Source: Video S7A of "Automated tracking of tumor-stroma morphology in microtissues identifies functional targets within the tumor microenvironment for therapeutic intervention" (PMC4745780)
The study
The authors grow human LNCaP prostate cancer cells with PF179T cancer-associated fibroblasts in a thin layer of extracellular matrix, film them live for about two weeks, measure fibroblast area, motion and branching automatically, and test small-molecule inhibitors.

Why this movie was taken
It is part of the inhibitor series and probably shows the vehicle (DMSO) control, in a Matrigel/collagen mixture. Left: GFP in the fibroblasts (green). Right: the computed segmentation of the same field by local adaptive thresholding (white: pixels scored as fibroblast; black: background). LNCaP cells are present but not visible. Images are from an Incucyte FLR; the methods state one image per hour, but no clock or scale bar is printed. Compounds or vehicle were added after 4 days of culture; whether the movie starts before then is not stated.

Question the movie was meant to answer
How do the number, shape, area and movement of the fibroblasts behave over time in this culture condition, as a reference for inhibitor-treated cultures?

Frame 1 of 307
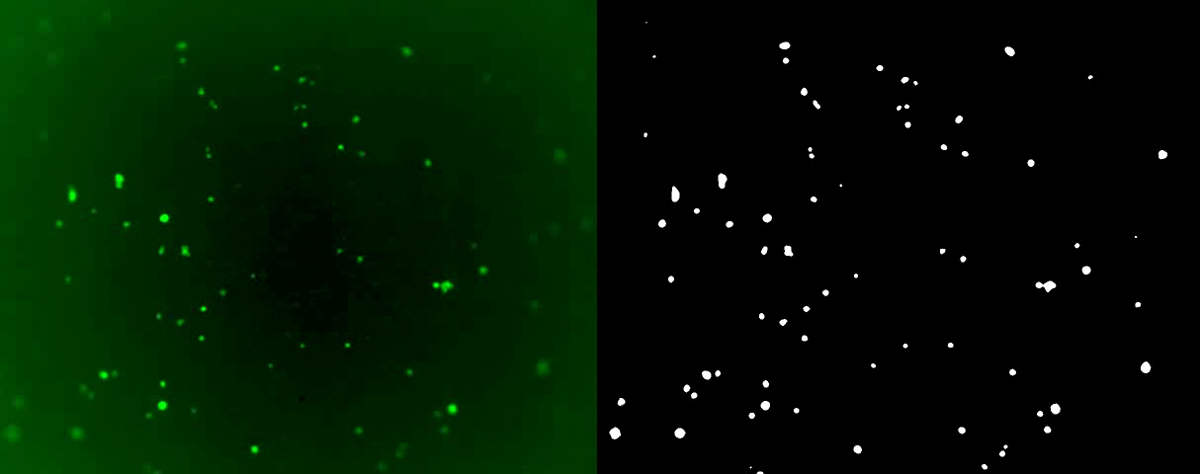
The culture pairs PF179T cancer-associated fibroblasts with LNCaP prostate cancer cells in a thin Matrigel/collagen gel, a small model of tumour stroma. Only the fibroblasts carry GFP, so the tumour cells are present but unseen. In collagen-containing gels, fibroblasts generally grip fibres through integrins, extend actin- and microtubule-supported protrusions, and pull with actomyosin, which lets them elongate, migrate and remodel the matrix. Tumour cells and fibroblasts can also exchange growth factors and matrix signals. The experiment follows fibroblast number, area, shape and motion, probably with vehicle only, as the baseline for judging inhibitors.

At this moment the fibroblasts are still rounded and mostly solitary: the segmentation scores roughly 60 to 70 compact objects, with no long processes and no network. A few touching or lobed objects could be neighbouring cells, a dividing pair or small clumps from seeding. Some cells are sharp and others blurred, consistent with cells suspended at different depths, so apparent size partly reflects focus. Roundness suggests that they were embedded recently and have not yet built adhesions and polarity, which would fit a start near seeding rather than after four days. Poor adhesion or cell damage could look similar; later spreading would argue against those.

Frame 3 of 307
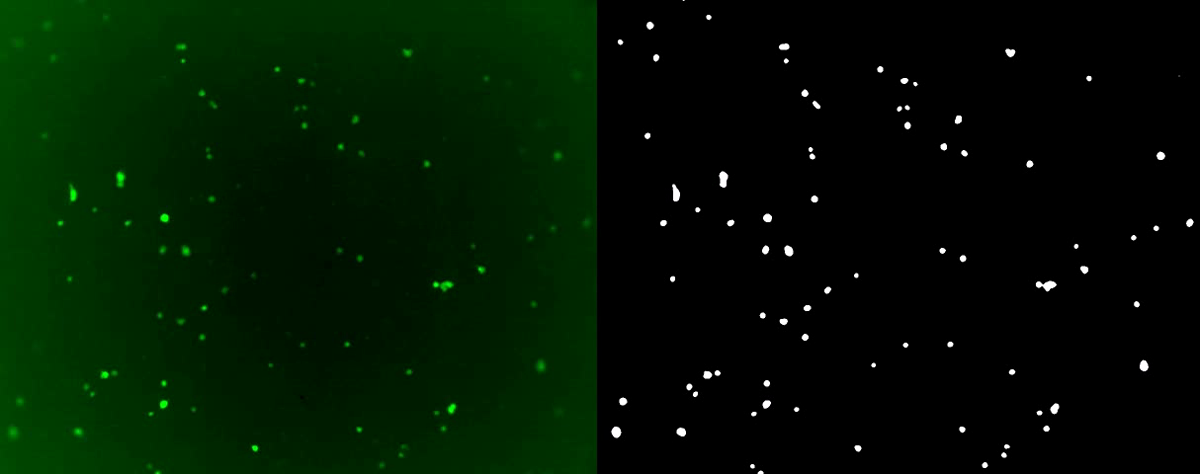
The fibroblasts remain almost stationary and mostly rounded, but a few are starting to lose their round outline. Over about two hours, if imaging was hourly, the already elongated cell on the left tapers at one end, and the single cell beside the brightest cluster and the one near the lower right turn angular or lobed. These are probably the first blebs or short actin-driven protrusions probing the gel. Sharper focus could also reveal pre-existing irregularity, so this is only a hint of spreading.

The mask gains objects mainly near the field margins, where faint, blurred cells sharpen as the background haze falls. Those fibroblasts were mostly present already, so the gain reflects detection rather than proliferation. Cells on opposite sides also shift very slightly inward together. That shared movement fits gel settling or a focus change better than migration. Contraction by the fibroblasts is possible but less likely while they are so poorly spread.

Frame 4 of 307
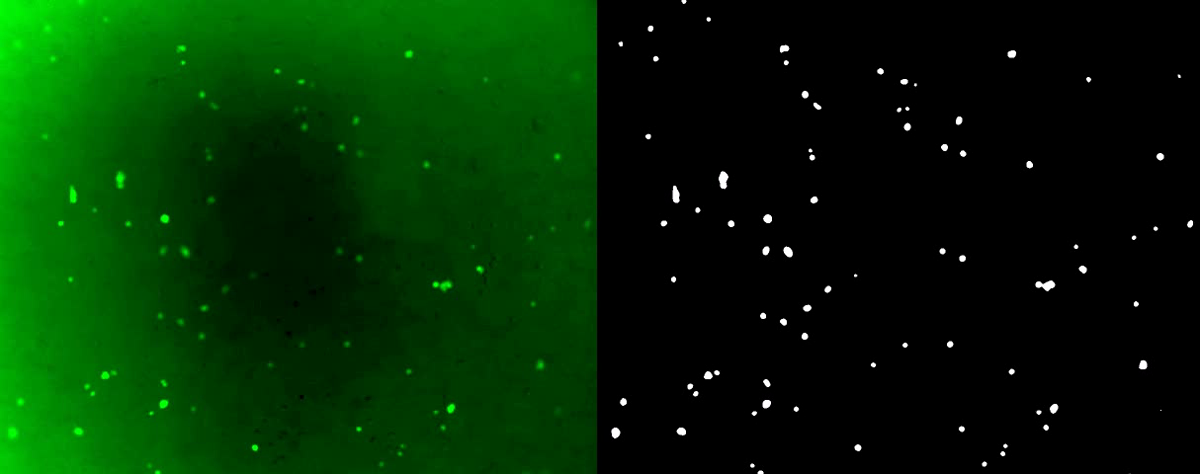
The fibroblasts remain rounded and nearly stationary, so over this interval, about an hour if imaging was hourly, they have not begun sustained spreading or migration. The tapered cell on the left now has a shorter, blunter tip, and none of its neighbours has extended a lasting process. This weakens the earlier hint of spreading: the taper was either a brief protrusion that pulled back, as poorly anchored cells often do, or a change in focus. Probably the cells are still forming the integrin contacts needed to stabilise a protrusion.

The haze nearly doubles around the cells without the fibroblasts brightening to match, so this is not rising GFP expression. A companion movie of the same inhibitor series brightens at the same frame, so fluorescent medium, probably added soon after seeding, fits better than uneven lighting. Small dark specks now stand out in it, possibly unlabelled tumour cells displacing the medium. The mask keeps nearly the same set of cells, with no sign of division or loss. Upper cells drift slightly inward together, again more like gel settling or refocusing than crawling.

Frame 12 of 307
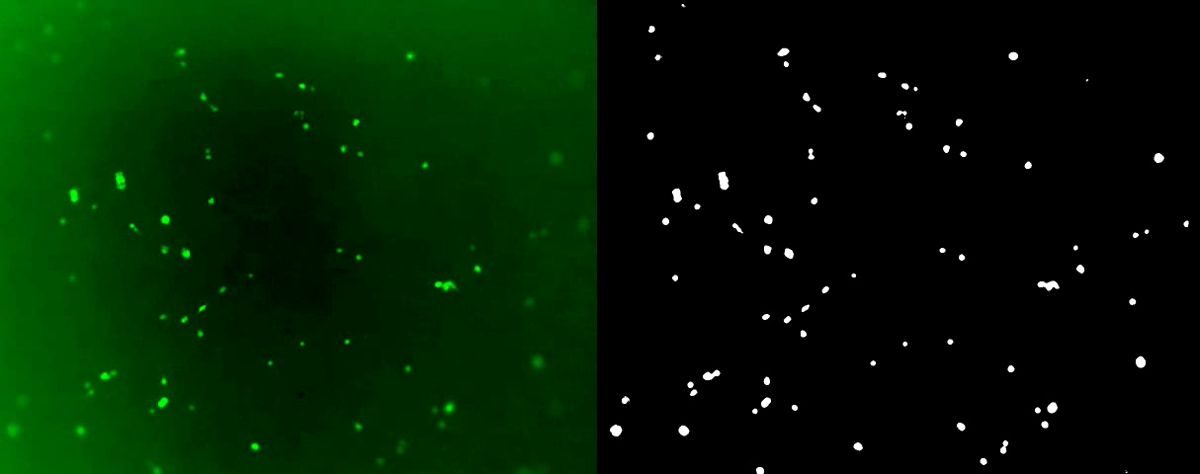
A few fibroblasts now begin to polarise, while most stay round and in place. The clearest is the small cell to the left of the bright round one. It is still round at frame 4, has a thin tail by frame 7 and still carries it, slightly shorter, at frame 12, about five hours if imaging was hourly. That persistence suggests matrix contacts, probably integrin-based, now hold a protrusion. Several cells in the lower left-centre also become oblong, and the bright cluster on the right changes from compact lobes to a more irregular outline, perhaps as its cells begin spreading. By contrast, the formerly tapered left cell becomes shorter and blockier, so spreading is not synchronous.

All the cells also draw together by nearly 1% of their spacing. Because most have not spread, gel settling probably carries them, rather than their own traction.

Focus explains part of the change: central cells sharpen while marginal ones blur, so some processes may have existed unseen. Blurring also explains the larger mask objects at the right margin and some small losses at upper left, rather than cell growth or death. I see no clear division.

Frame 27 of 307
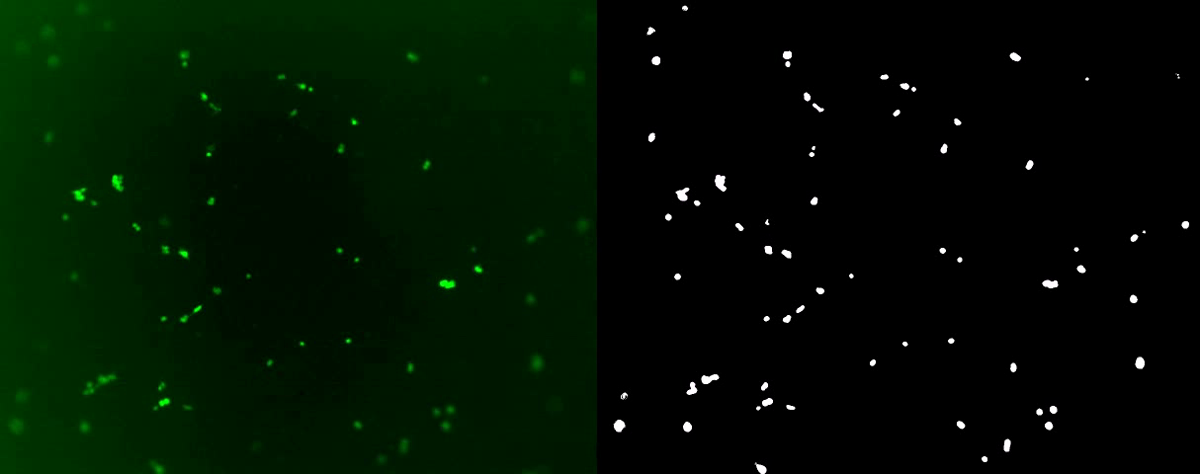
The fibroblast population is now diverging: a few cells extend irregular processes while some round ones lose their GFP. The bright round cell at left-centre starts fading between frames 15 and 17 and is almost invisible by frame 22, within about seven hours if imaging was hourly. It neither moves nor spreads, and its neighbours stay sharp, so membrane rupture with GFP leaking out, meaning cell death, fits better than defocus. Several other compact cells leave the mask, including ones at upper right-centre and lower left-centre. Some have probably died too, perhaps for lack of adhesion, though a focal shift could hide others.

Meanwhile, the blocky clump at far left becomes star-shaped by frame 19, and an upper-left cell gains a fine, forked process, probably actin-driven probing of the gel. Neither cell travels far. The small tailed cell pulls its tail back by frame 22, so my earlier inference of a stable matrix anchorage was too strong. The right-hand cluster also compacts, so spreading remains reversible.

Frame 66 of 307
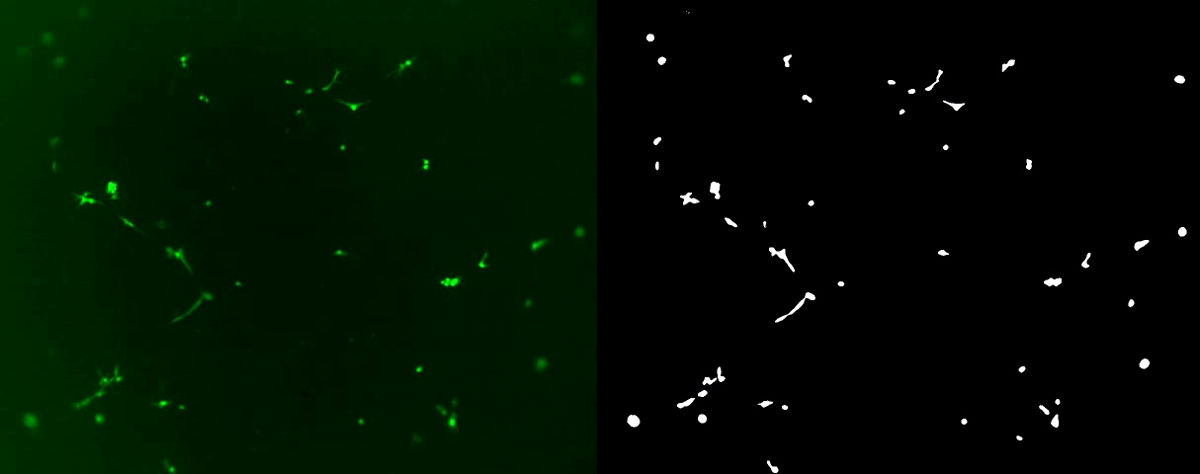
The surviving fibroblasts are now switching from rounded to spindle-shaped, in about 39 hours if imaging was hourly. The change is staggered: left of centre, two cells in line become one continuous elongated object by frame 40, which links with a rounded neighbour by about frame 50 and stays linked. The lower-left cluster opens into separate elongated cells, upper-centre cells draw out long processes from about frame 47, and the pair left of centre extends a long one only after frame 59. Sustained elongation suggests integrin contacts and actin-microtubule support now hold protrusions. It argues against general adhesion failure, fitting gradual recovery after embedding. Cell bodies still travel little, and apparent contacts may be overlap in depth.

Other cells do not join in. The right-hand cluster stays compact, and the upper-left forked process shortens. Three small, sharp cells in the lower centre vanish one after another by frame 53, probably by death. The mask's falling object count therefore mixes cell loss, merging and focus, with no clear division.

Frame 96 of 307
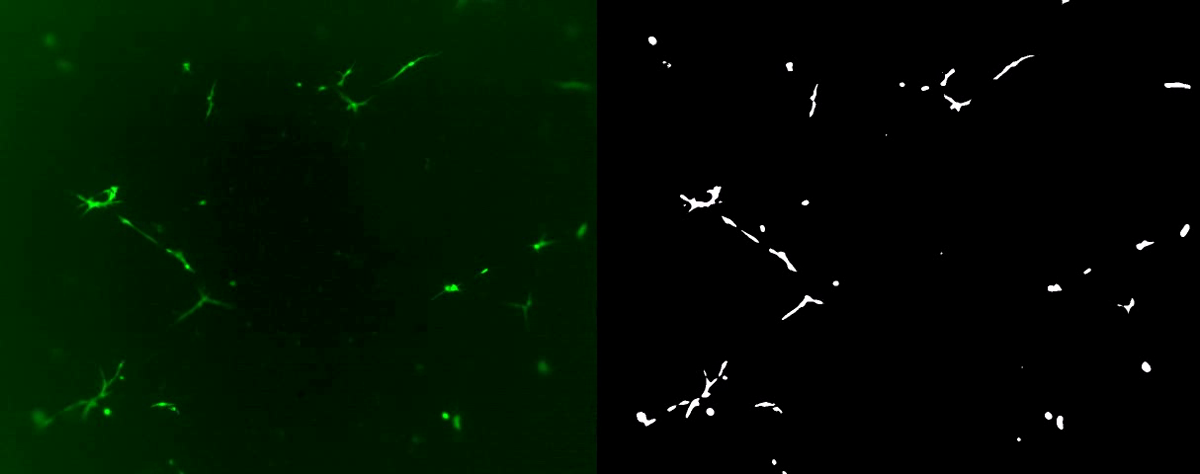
The fibroblast population is splitting into cells that spread and cells that disappear. Over about 30 hours if imaging was hourly, a left-side spindle extends a long process toward its neighbour by frame 86, the cell below it becomes three-pronged, and an upper-centre cell stretches into a long spindle between frames 81 and 91. Late starters join in: blurred round cells near the right margin elongate or branch by about frame 81, and an upper-left cell only by frame 96. The far-left star and its neighbour appear to bridge, while the lower-left group branches further. Bodies stay largely in place, so cells are building arms rather than migrating. The end-to-end alignment probably reflects traction-aligned collagen guiding protrusions, although fibres are unseen.

Meanwhile, at least five compact, isolated cells through the centre, right and lower regions fade without ever spreading, probably dying from failed anchorage. The mask breaks thin processes into pieces, so object counts misstate cell number. I see no clear division.

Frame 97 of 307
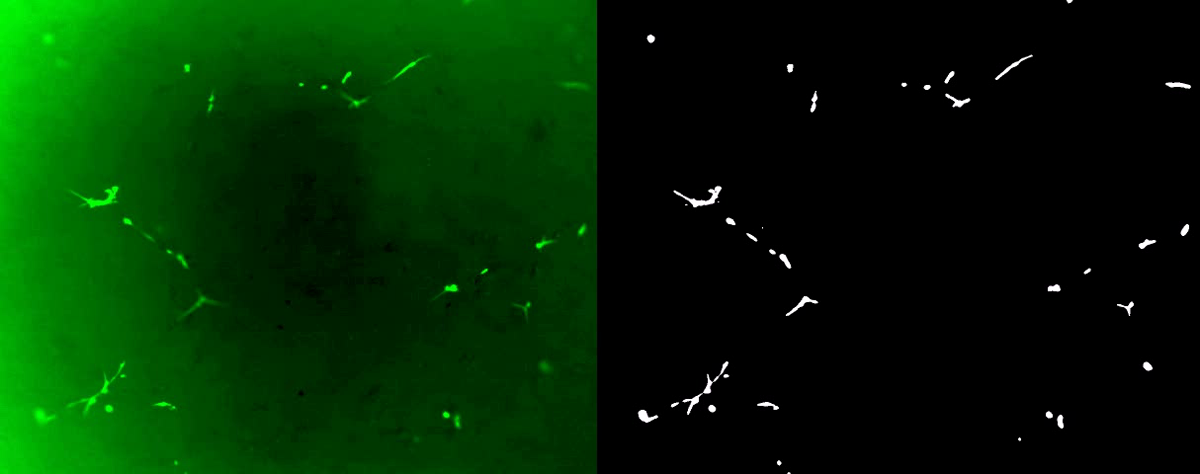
Many fibroblasts partly pull in or rearrange their processes between these two frames, an abrupt shift after slow elongation. The spindle at upper left shortens into two lobes, the long left-side process thins into bead-like segments, and the upper-centre cells lose fine side branches. The far-left star drops several short spikes but keeps its main outer arm, so this is remodelling of weakly held tips rather than general collapse.

The surrounding haze jumps at the same time. At one image per hour, this is 96 hours after frame 1, matching the stated day-4 addition, and a companion movie of the inhibitor series shows the same jump at the same frame. There the segmented area falls by about 60%, against about 17% here, so medium handling with a milder agent, probably vehicle, is likely. Cooling or mechanical disturbance could briefly raise contractility or weaken protrusions; refocusing and lower contrast could mimic thinning. The match also supports a start near seeding.

Two small compact cells left of centre disappear, through death, displacement or lost contrast. A clear gap now separates the far-left star from its neighbour, so the earlier bridge was unproven.

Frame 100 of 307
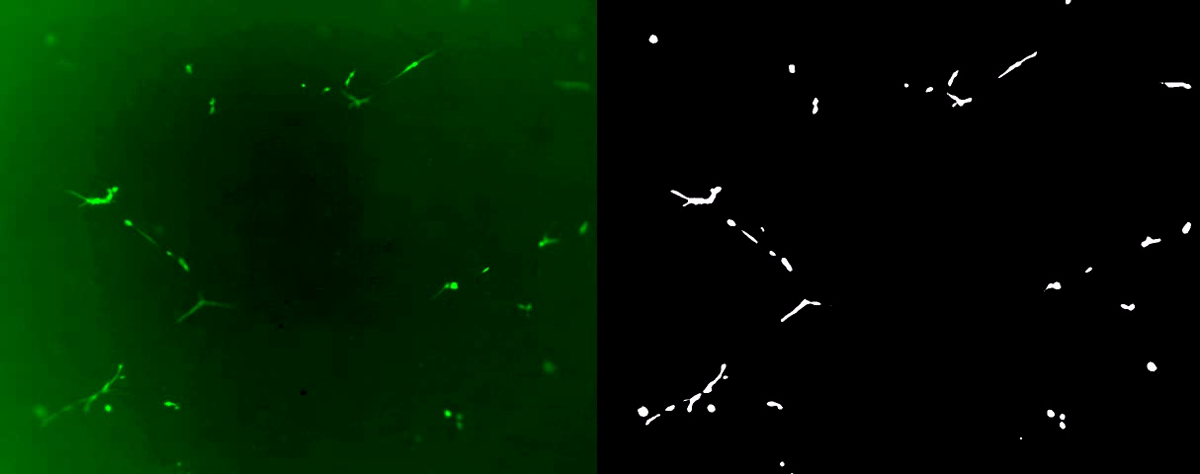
The fibroblasts continue to remodel after the abrupt change at frame 97, with no coordinated recovery yet. Over about three hours, if imaging was hourly, the small branched cell near the right margin pulls its prongs into a compact body, and the small lower-left cell shortens. The upper-left spindle steadily loses its tapered tips, leaving two compact lobes. This is probably retraction as actomyosin tension overcomes weak matrix contacts. The two lobes could also be a dividing cell or two neighbours, but I see no rounding into one body and then cleavage.

Other cells hold their shape: the far-left star keeps its outward arm, the three-pronged cell keeps its branches, and the upper spindle lengthens slightly at its outer end. This argues against a general toxic or contractile response. The lower-left group loses fine side branches while its mask fragments, but falling fluorescence and contrast could explain part of that. Cell bodies barely move, so adhesion and shape are changing more than position.

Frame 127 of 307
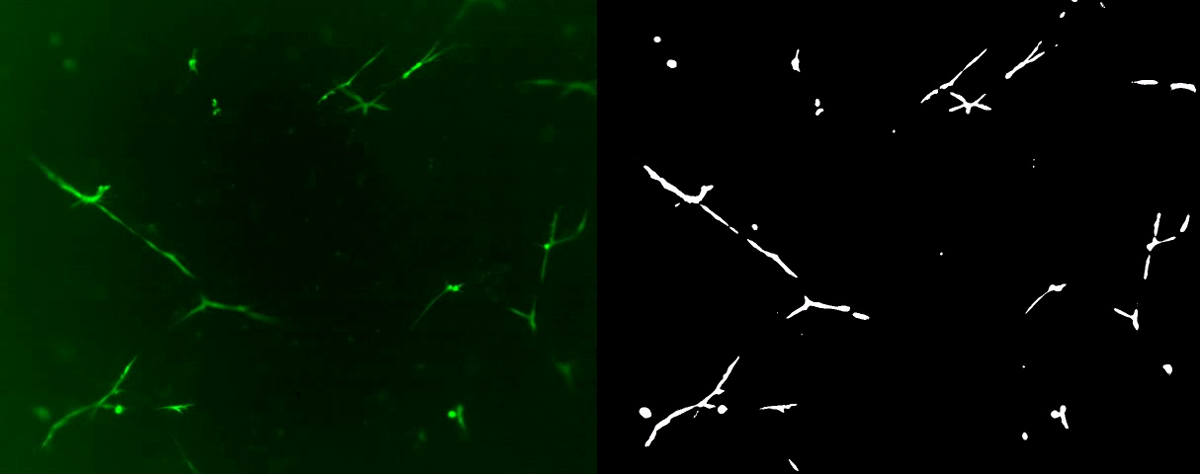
The fibroblasts recover from the earlier retraction and now extend further than before it. Over about 27 hours, if imaging was hourly, the far-left cell lengthens its outward arm, mostly by frame 109, and the beaded process beside it becomes a smooth strand reaching toward that cell by about frame 118. The three-pronged cell extends one arm away from the strand. Compact cells also respond: one near the right margin branches by frame 105, its upper neighbour sends out opposing processes from frame 113, and the upper-centre fragments become a long spindle beside a star-shaped cell.

Such sustained outgrowth suggests renewed actin-microtubule extension along firmer matrix contacts, so the retraction was probably a transient disturbance. Falling haze helps reveal thin processes, but cannot explain the progressive lengthening. Cell bodies stay largely in place. The in-line strands fit collagen guidance, although contact between cells remains unproven. The upper-left two-lobed object stays compact, so recovery is uneven. As processes become continuous, mask fragments join without implying fewer cells.

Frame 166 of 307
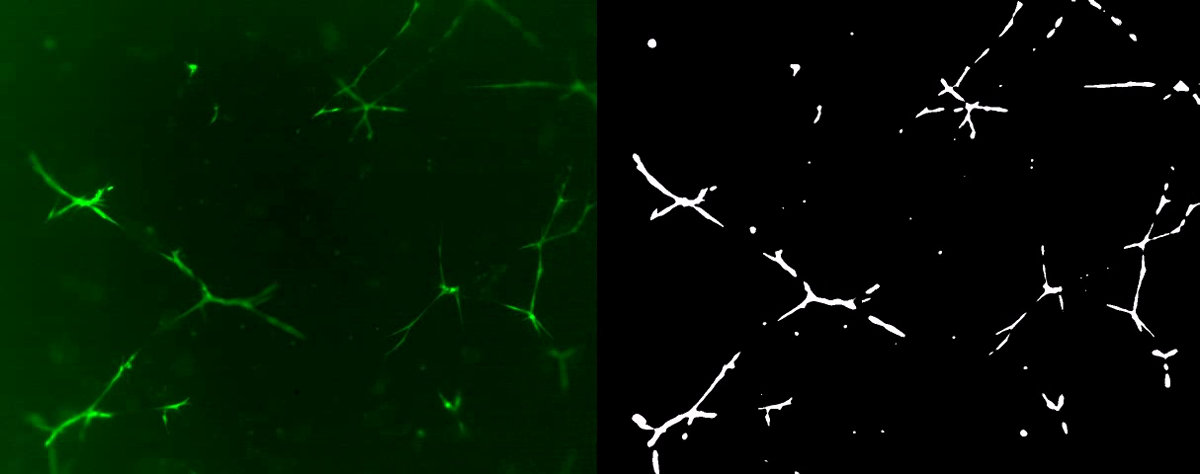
The fibroblasts now shift from lengthening single processes to branching, while giving up some older extensions, so the network is being rebuilt rather than simply growing. The far-left cell and its neighbour form an almost continuous strand at frame 140. It thins from about frame 147 and a gap opens during the 150s, as the far-left cell sprouts side arms and the three-pronged cell forks its outer arm. Tension or weakening matrix contact probably drives the retraction; this separation shows the strand was no stable connection.

Elsewhere, the right-centre cell grows an upward process from about frame 140, the two right-margin cells come to lie nearly end to end, and an upper-right process lengthens. The round cell in the lower-left group becomes a side branch by frame 140, probably by spreading late or merging visually with its neighbour.

In the upper centre, one spindle's bright body advances along its track, suggesting true migration. The body of the other compacts at frame 150, appears as two round pieces at 151-152, and is replaced by a thin, dim strand by 154-156. This could be division followed by rapid respreading; rupture or fragmentation is also possible. The upper-left cells remain compact. Fading, beaded processes fragment the mask.

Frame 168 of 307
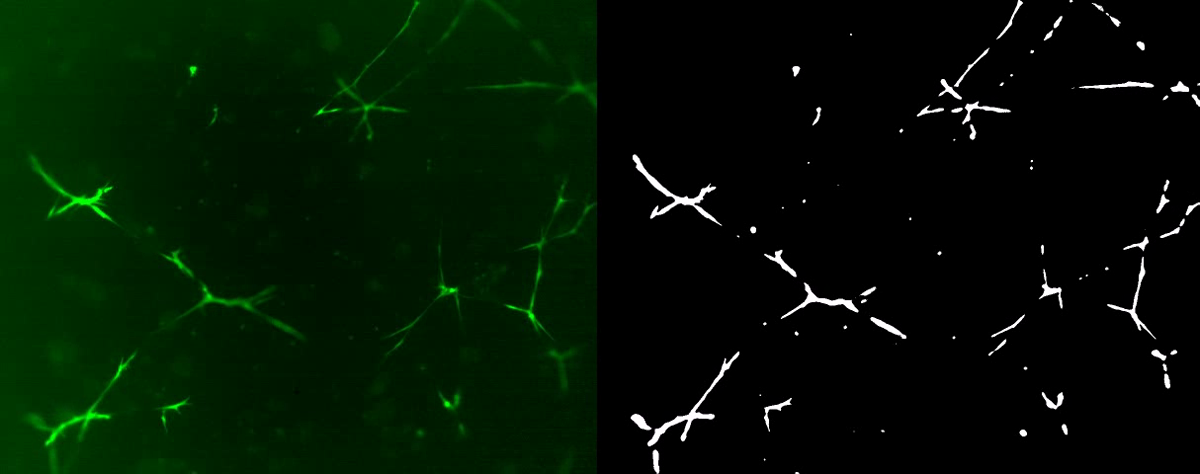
The fibroblasts hold their established shapes over these two frames, about two hours if imaging was hourly, while making only small adjustments at their edges. Bodies and main arms stay in place, and the gap between the far-left cell and the three-pronged cell neither closes nor widens measurably. The retraction that opened it has therefore paused or become too slow to see here, and tension and matrix attachment are probably close to balance on this timescale.

The clearest local change is near the free end of the lower-left strand: a small knob on its side gives way to a thin, forward-pointing spike, while the tip itself hardly advances. The far-left cell also reshapes the short spikes around its body and upper arm. This is probably actin-driven probing of the gel, though slight refocusing could contribute. The mask loses a faint, blurred object at upper left and breaks some dim processes, which reflects thresholding rather than death or retraction. I see no division.

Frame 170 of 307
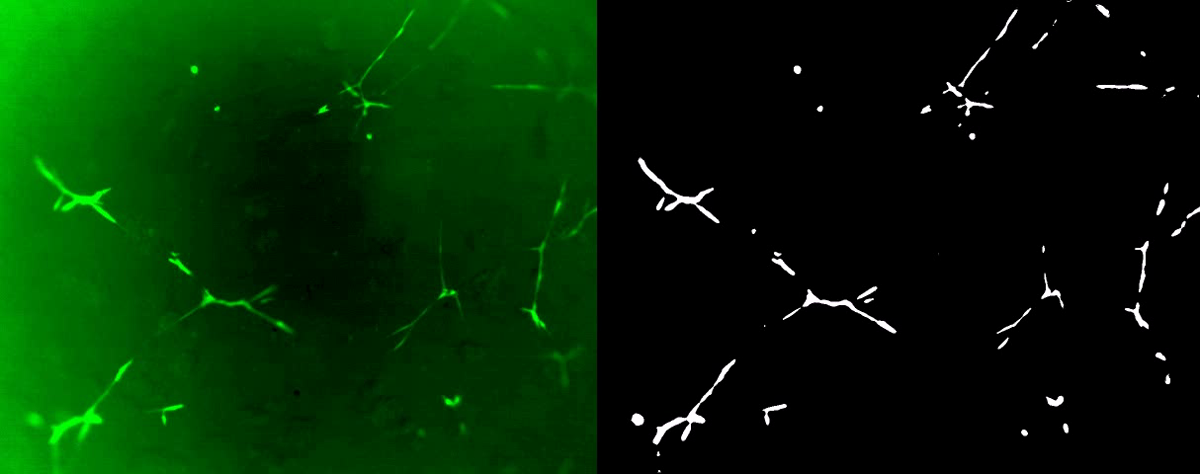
Many fibroblasts abruptly pull in their finest processes while keeping their main arms, much as they did at frame 97. By frame 169 the two compact upper-left cells have rounded into smooth dots, the upper-centre star has lost much of its side arms, leaving isolated beads where two of their ends were, and the long upper-right process has shortened from its free tip. The far-left cell loses its short spikes, and the lower-left strand loses its new one. Haze and defocus hide some thin parts at frame 169, but most losses persist when cells sharpen at frame 170, so much of the retraction is probably real.

The haze jumps again, 72 frames after the previous shock. At hourly imaging this is day 7, so a medium or vehicle change is likely. Brief cooling or fluid shear probably tips the balance toward actomyosin contraction, stripping weakly attached, actin-rich tips while thicker, better anchored arms hold. The quiet state at frame 168 was therefore easily disturbed.

